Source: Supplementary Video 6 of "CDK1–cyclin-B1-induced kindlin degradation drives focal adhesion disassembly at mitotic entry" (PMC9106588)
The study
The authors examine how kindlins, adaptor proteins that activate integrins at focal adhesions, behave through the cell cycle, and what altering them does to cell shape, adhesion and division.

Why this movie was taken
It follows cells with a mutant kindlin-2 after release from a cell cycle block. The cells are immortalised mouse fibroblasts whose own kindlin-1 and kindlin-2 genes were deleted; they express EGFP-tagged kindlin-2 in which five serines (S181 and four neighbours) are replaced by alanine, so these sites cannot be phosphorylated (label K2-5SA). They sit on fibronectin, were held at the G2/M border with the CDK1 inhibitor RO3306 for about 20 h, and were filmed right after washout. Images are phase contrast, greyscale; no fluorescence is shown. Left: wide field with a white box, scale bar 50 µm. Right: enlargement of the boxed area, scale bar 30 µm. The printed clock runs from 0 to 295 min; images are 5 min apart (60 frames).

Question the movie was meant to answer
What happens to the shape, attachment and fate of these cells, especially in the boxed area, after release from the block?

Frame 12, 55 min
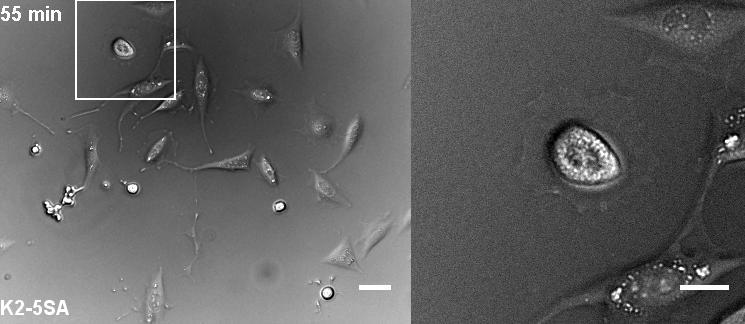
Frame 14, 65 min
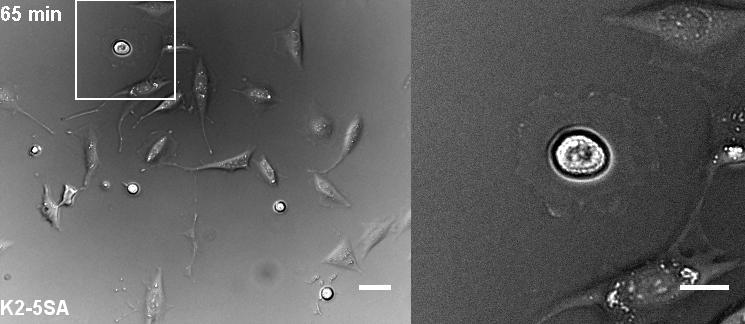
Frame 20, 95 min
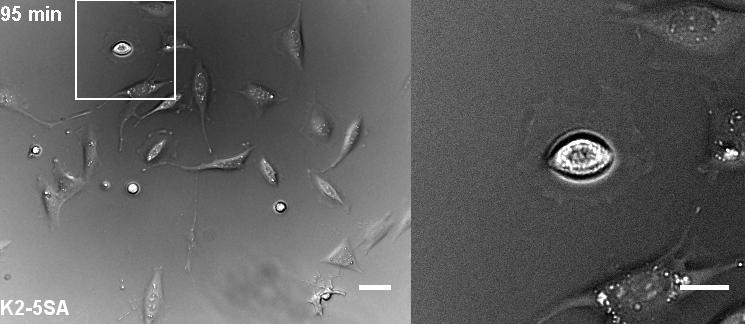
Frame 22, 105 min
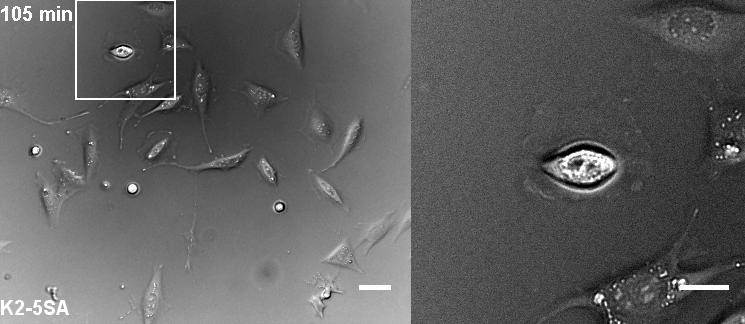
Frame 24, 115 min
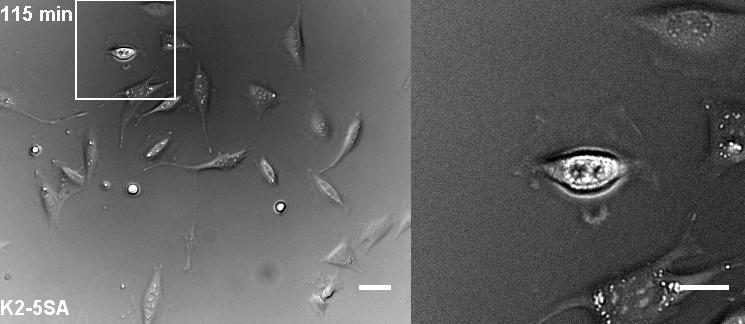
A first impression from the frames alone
The body rounds while a ruffling sheet stays spread under or around it for over two hours. Seen: the body becomes a tall oval by 60-65 min, yet a scalloped, moving edge is still traceable well beyond it until 200 min. Its shape changes between frames, which fits live lamella better than a dead footprint or retraction fibres alone. Known: mitotic rounding normally draws the margin in along with cortical stiffening. Inference: CDK1-driven body contraction and integrin release at the edge may be separable steps, with K2-5SA blocking only the second. Caution: this is one cell, with no adhesion label.

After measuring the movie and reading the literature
Cell body rounds while its thin rim stays
In one boxed fibroblast carrying a kindlin-2 that resists mitotic destruction, and in a second such cell in another movie, the cell centre draws up into a tall oval while a thin skirt of cell stays spread on the surface, as the paper's own figure already outlines.

Two limits come first. The movie carries no DNA or adhesion label, so the mitotic state of the cell and the cause of what it does are untested here; and my numerical comparisons with wild type failed, so that contrast rests on the eye.

A cell entering mitosis normally lets go at its edge and gathers into a ball. In this movie the boxed fibroblast, whose kindlin-2 cannot be phosphorylated at the mitotic sites, gathers its centre but keeps a thin skirt on the fibronectin. The first reader saw this correctly. A scalloped, ruffling rim is visible well outside the bright body from 60 to 200 min, and disappears when the cell blebs and dies at 205 min. The traced rim encloses roughly three to four times the body's area and, in most frames, exceeds an empty-background trace. Kymographs show it sliding inward and ruffles later appearing farther out; stage drift is about one pixel. A dead footprint would not behave this way.

Three corrections matter. The body is not steadily round: it becomes lemon-shaped, rounds again, then turns teardrop. Around 140-165 min it lies at the sheet's lower edge. And the edge did retract partly. So the idea that the mutant blocks only edge release goes too far: body rounding is late, near 60 min, whereas the boxed wild-type cell is round at 5 min. The scale bars also disagree with the enlargement, so only ratios should be trusted.

The form appears in two of two boxed 5SA cells and, more weakly, one of one SWAP cell; it is not seen by eye in the one boxed wild-type cell or, at ordinary contrast, in S181D.

The best explanation, inferred, is incomplete mitotic rounding because stable kindlin-2 keeps the periphery attached. The main rival is a stressed cell already heading for apoptosis, since it dies undivided. Stronger interphase adhesion may contribute, and the paper's adhesion counts in 5SA also drop within 10 min, against a simply frozen edge.

The source paper already displays this. Fig. 4f draws wide dashed margins round a raised 5SA body, Extended Data Figs 4 and 6 show similar cells, and Video 6 is titled as apoptosis of a cell failing mitotic rounding. Cells with active Rap1 are also known to stay flat in mitosis. What is left is a ruffling detail in one unlabelled cell. I score it low: real, but already shown.

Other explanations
(a) Dead footprint or retraction fibres only. AGAINST: rim moves, advances again and bears new ruffles; vanishes with the cell at 205 min. No TIRF, so fibres may contribute. 0.07. (b) Body lifting is not mitotic but stress or early apoptotic contraction in a well-spread cell after 20 h RO3306. FOR: dies at 205 min without division, vesicles pile up beside the body, late and unstable rounding; mitosis cannot be verified. AGAINST: no blebbing for about 140 min after rounding, live ruffling, same form in a second 5SA movie. 0.15. (c) Larger or stickier interphase spreading of the mutants leaves a wide margin regardless of mitotic phosphorylation. FOR: 5SA and SWAP have about twice the interphase FAs (Ext. Data Fig. 4e). Overlaps the main reading and cannot be separated here. 0.06 as sole cause. (d) Halo, focus or display artefact. AGAINST: the rim lies well beyond the phase halo, is seen in raw enlarged frames and not round the WT rounded cell by eye. 0.02.

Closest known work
Nearest: PMC9106588 (source, opened): same mutant and same picture, margin drawn; it calls it failed rounding rather than separable steps. Nearest outside the source: PMC5778756 (opened): HeLa with active Rap1, which prevents FA disassembly, are kept 'flat in mitosis'; same principle, different integrin activator, no ruffling-sheet analysis in the passages read. PMC10165398 (opened): mitotic cells stay flat when forced to adhere strongly, and rounding needs Ect2 activation and Rap1 inactivation, citing Dao 2009 (not opened). PMC7619237 (opened): 'isomorphic' divisions that keep interphase shape; different cells, no kindlin result in the passages read. PMC10104879 (opened): kindlin in mitotic adhesion force; no retained sheet in the passages read. PMC6122981 and PMC3763371 (abstracts only): CDK1 controls adhesion area; the CDK1 substrate Ect2 drives rounding. Left as new: only the unproved detail that the retained margin keeps ruffling and re-advances during a failed, prolonged rounding.

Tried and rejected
First edge finder locked on to the phase halo and was discarded. A full-circle trace in WT gave ridge 0.80-0.96, as high as 5SA, because it locked on to neighbours; sector-limited ridge scores did not separate WT (0.58-0.84) from 5SA (0.41-1.05) and overlapped the nulls (5SA background max 0.66, WT background max 0.62). The annulus-maximum statistic was higher in WT (1.27-1.33) than in 5SA (0.73-0.97; null 0.60), probably swayed by neighbours. All three numerical WT controls thus failed or went against me; WT absence rests on eye inspection. Automatic areas before rounding (frames 3-11) jumped between true rim and body and are not used. Frame-to-frame rim displacement (median 1.2 um, 90th percentile 7.3) mixes motion with trace jumps and is not used. Drift from a neighbour cell was rejected because that cell moves.

